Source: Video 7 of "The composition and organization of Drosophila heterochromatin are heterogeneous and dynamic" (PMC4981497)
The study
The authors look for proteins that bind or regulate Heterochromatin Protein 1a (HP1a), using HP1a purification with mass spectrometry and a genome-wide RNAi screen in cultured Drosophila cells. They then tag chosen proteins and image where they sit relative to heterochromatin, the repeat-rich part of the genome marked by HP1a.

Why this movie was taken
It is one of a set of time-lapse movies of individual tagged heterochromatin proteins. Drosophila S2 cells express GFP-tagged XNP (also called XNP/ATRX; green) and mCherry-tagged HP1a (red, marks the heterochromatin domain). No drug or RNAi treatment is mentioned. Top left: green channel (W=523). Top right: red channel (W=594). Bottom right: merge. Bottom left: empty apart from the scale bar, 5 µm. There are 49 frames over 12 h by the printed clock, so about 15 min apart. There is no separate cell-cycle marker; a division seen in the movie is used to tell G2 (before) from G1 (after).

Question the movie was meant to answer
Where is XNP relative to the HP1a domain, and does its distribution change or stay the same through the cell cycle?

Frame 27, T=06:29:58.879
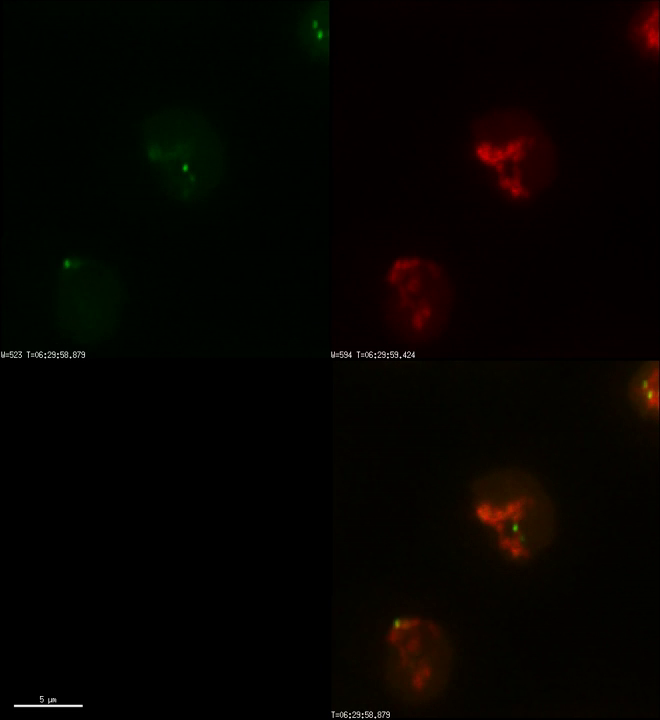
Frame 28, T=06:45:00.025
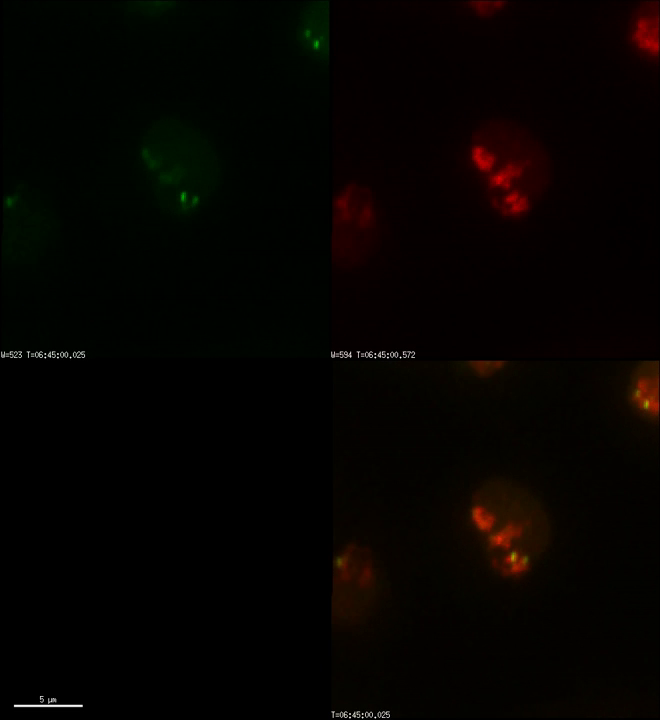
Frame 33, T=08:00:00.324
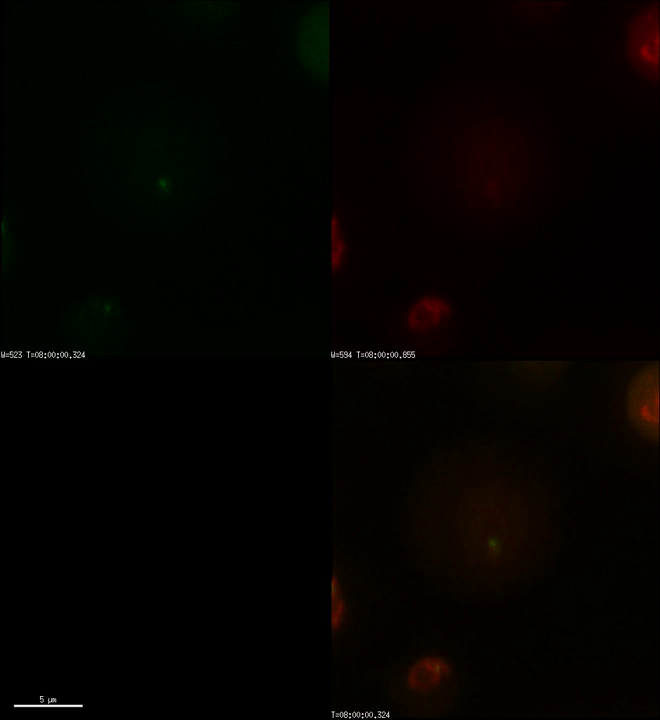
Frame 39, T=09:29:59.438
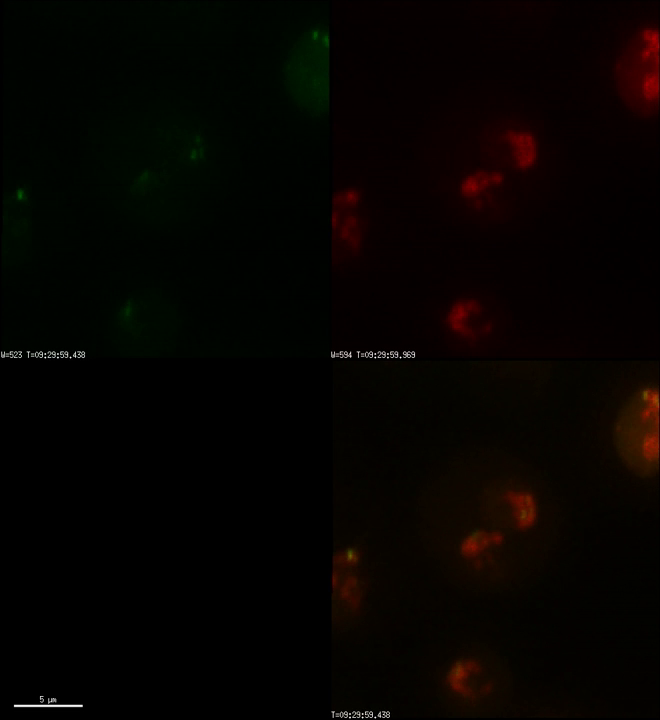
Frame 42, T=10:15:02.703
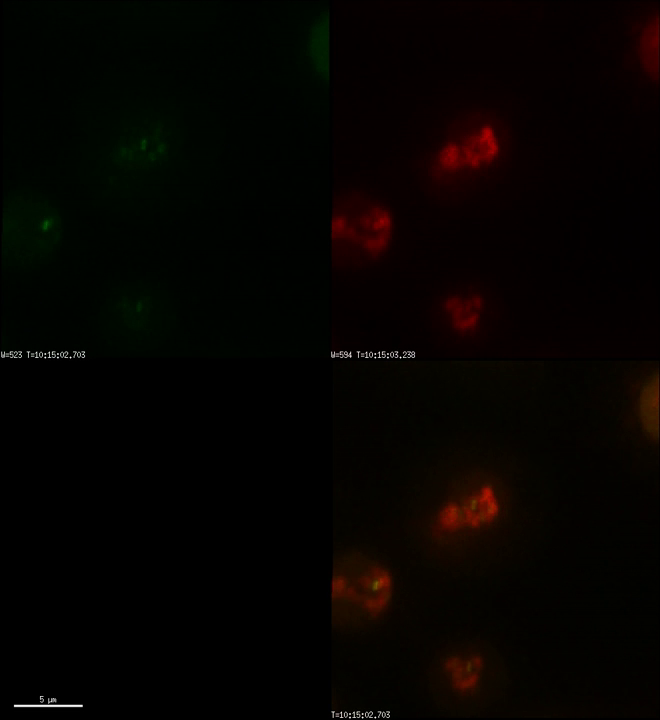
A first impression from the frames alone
XNP stays on a few mitotic sites after most HP1a has left the chromosomes. At 8 h the HP1a clumps are gone and HP1a is spread through a round area much wider than the nucleus. A compact XNP focus still stands out. My notes record two XNP foci 3 µm apart at 8 h 15 min, and each separated chromosome set carries XNP foci at 8 h 30 min. The weak XNP over the rest of the domain disappears with HP1a. This points to two binding modes: a broad one that follows HP1a and is lost in mitosis, and a focal one that needs little HP1a and could mark the site for the next G1. The second mode is inference. Faint HP1a remains at the focus, and its brightness depends on focal plane.

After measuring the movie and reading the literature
XNP keeps a few spots through cell division
In the one dividing fly cell filmed, most of the chromatin protein XNP leaves the chromosomes along with its partner HP1a, but one or two XNP spots stay on, as the paper's own legend already says.

What cannot be tested here comes first: the movie holds one XNP division, at 15 min intervals, with no HP1a depletion, XNP mutant, FRAP or histone marker. Any statement that XNP binds without HP1a, or marks sites for the next cell cycle, is untested.

What is seen is clear. In this one cell, XNP foci persist in 3 of 3 mitotic frames. The brightest has contrast 103 just before mitosis, then 35, 17.5 and 25, all at least 39 times local noise. The strongest HP1a contrast in the cell drops from 140 to 11.4 and 8.5, and begins to return at 8 h 30 min. The two foci at 8 h 15 min are 2.9 um apart and both separated sets carry XNP at 8 h 30 min.

The evidence on mechanism is divided. Against a separate mode: HP1a is still present at the XNP focus, within a pixel in frame 33, and falls there to 22% and 13%, not far from XNP's 34% and 17%; bleed-through alone is unlikely to explain it. For a separate mode: XNP loss is uneven. Before mitosis there are eight XNP peaks above threshold. If all had kept the same 34%, several should be seen at 8 h; only one is, although synthetic spots of the predicted strengths were recovered in at least 14 of 15 trials down to contrast 3 in that frame. Merging of spots on the metaphase plate, or focus, could also hide them.

Five other movies were opened, none with XNP. ADD1-PB keeps weak spots; HP2, Lhr and SuUR show no clear spot; Odj is equivocal. Retention is therefore not common to all tagged proteins, on one division each.

The source paper already reports this. The legends of Video 7 and Figure 7-figure supplement 6 say that 1-2 foci remain chromatin-bound, and the figure shows the movie's own time points. The paper is not consistent: its text says retained signal distinguishes ADD1 from all other proteins analysed, and the Figure 7 cartoon leaves XNP off mitotic chromosomes. The pixels support the legends.

Elsewhere, a review places the main XNP focus at a decondensed satellite block by pericentromeric chromatin, and says the HP1a-binding motif matters for pericentromeric localization on polytenes; mouse ATRX is on metaphase II pericentric heterochromatin.

Verdict: real, and in the source paper. What remains is a small correction to the text and cartoon and an untested mechanism.

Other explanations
1. One binding mode, uniform loss; only the brightest site stays visible. For: similar fall of XNP and HP1a at the spot in frames 33-34. Against: predicted secondary spots absent in frames 33-34 at a sensitivity that would find them. About 20%; a denser site with higher avidity but the same mode is not excluded.
2. Focus held by residual HP1a. For: peaks within 1 px in frame 33, red/green ratio above that of several interphase foci. Against: HP1a contrast there only 3.9 in frame 35 while XNP is 25. About 30%.
3. Overexpressed GFP-XNP clump not on chromatin. For: tagged protein, no endogenous XNP shown. Against: foci go to both chromosome sets; XNP partly overlaps the centromere protein CID. About 5%.
4. Focus, merging of spots or display scaling. Cannot make the foci (z 39-77) but can change the percentages and hide weaker spots. About 3% for their presence; about 25% for the uneven loss.
These overlap and do not sum to one.

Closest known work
PMC4981497 (source, opened): same cell and same statement; nothing of the observation is left as new. Left over: local comparison with HP1a, the uneven-loss test, and the text/legend contradiction.
PMC10671109 (opened by passages): review; dXNP-L mainly in a separate focus at a transcribed decondensed satellite block near pericentromeric chromatin, and loss of its HP1a-binding motif moves it to euchromatin on polytenes. Same protein and probably same site; the passages read do not treat its mitotic localization. Its HP1a dependence argues against HP1a-free binding, in polytene cells.
PMC2944790 (opened by passages): mouse ATRX on pericentric heterochromatin at metaphase II. Same family on condensed chromosomes; differs in species, meiosis and fixed cells.
PMC10113154 (not opened, abstract): H3K9 methylases retained on mammalian mitotic chromosomes; different proteins.
Schneiderman 2009 is cited by the source but was not found.

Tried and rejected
Noise as the source of the green foci (rejected). Red at foci as pure bleed-through (not favoured; soft bound). Uniform proportional loss (disfavoured). Retention as general to all tagged heterochromatin proteins (rejected: no clear spot in HP2, Lhr, SuUR). ADD1 as a negative control (failed: it keeps spots too). Percentages as true protein fractions (rejected: 8-bit display video, focus unknown). A check returned nothing and was rerun in lighter form as a check. A second XNP division in the movie: none seen.

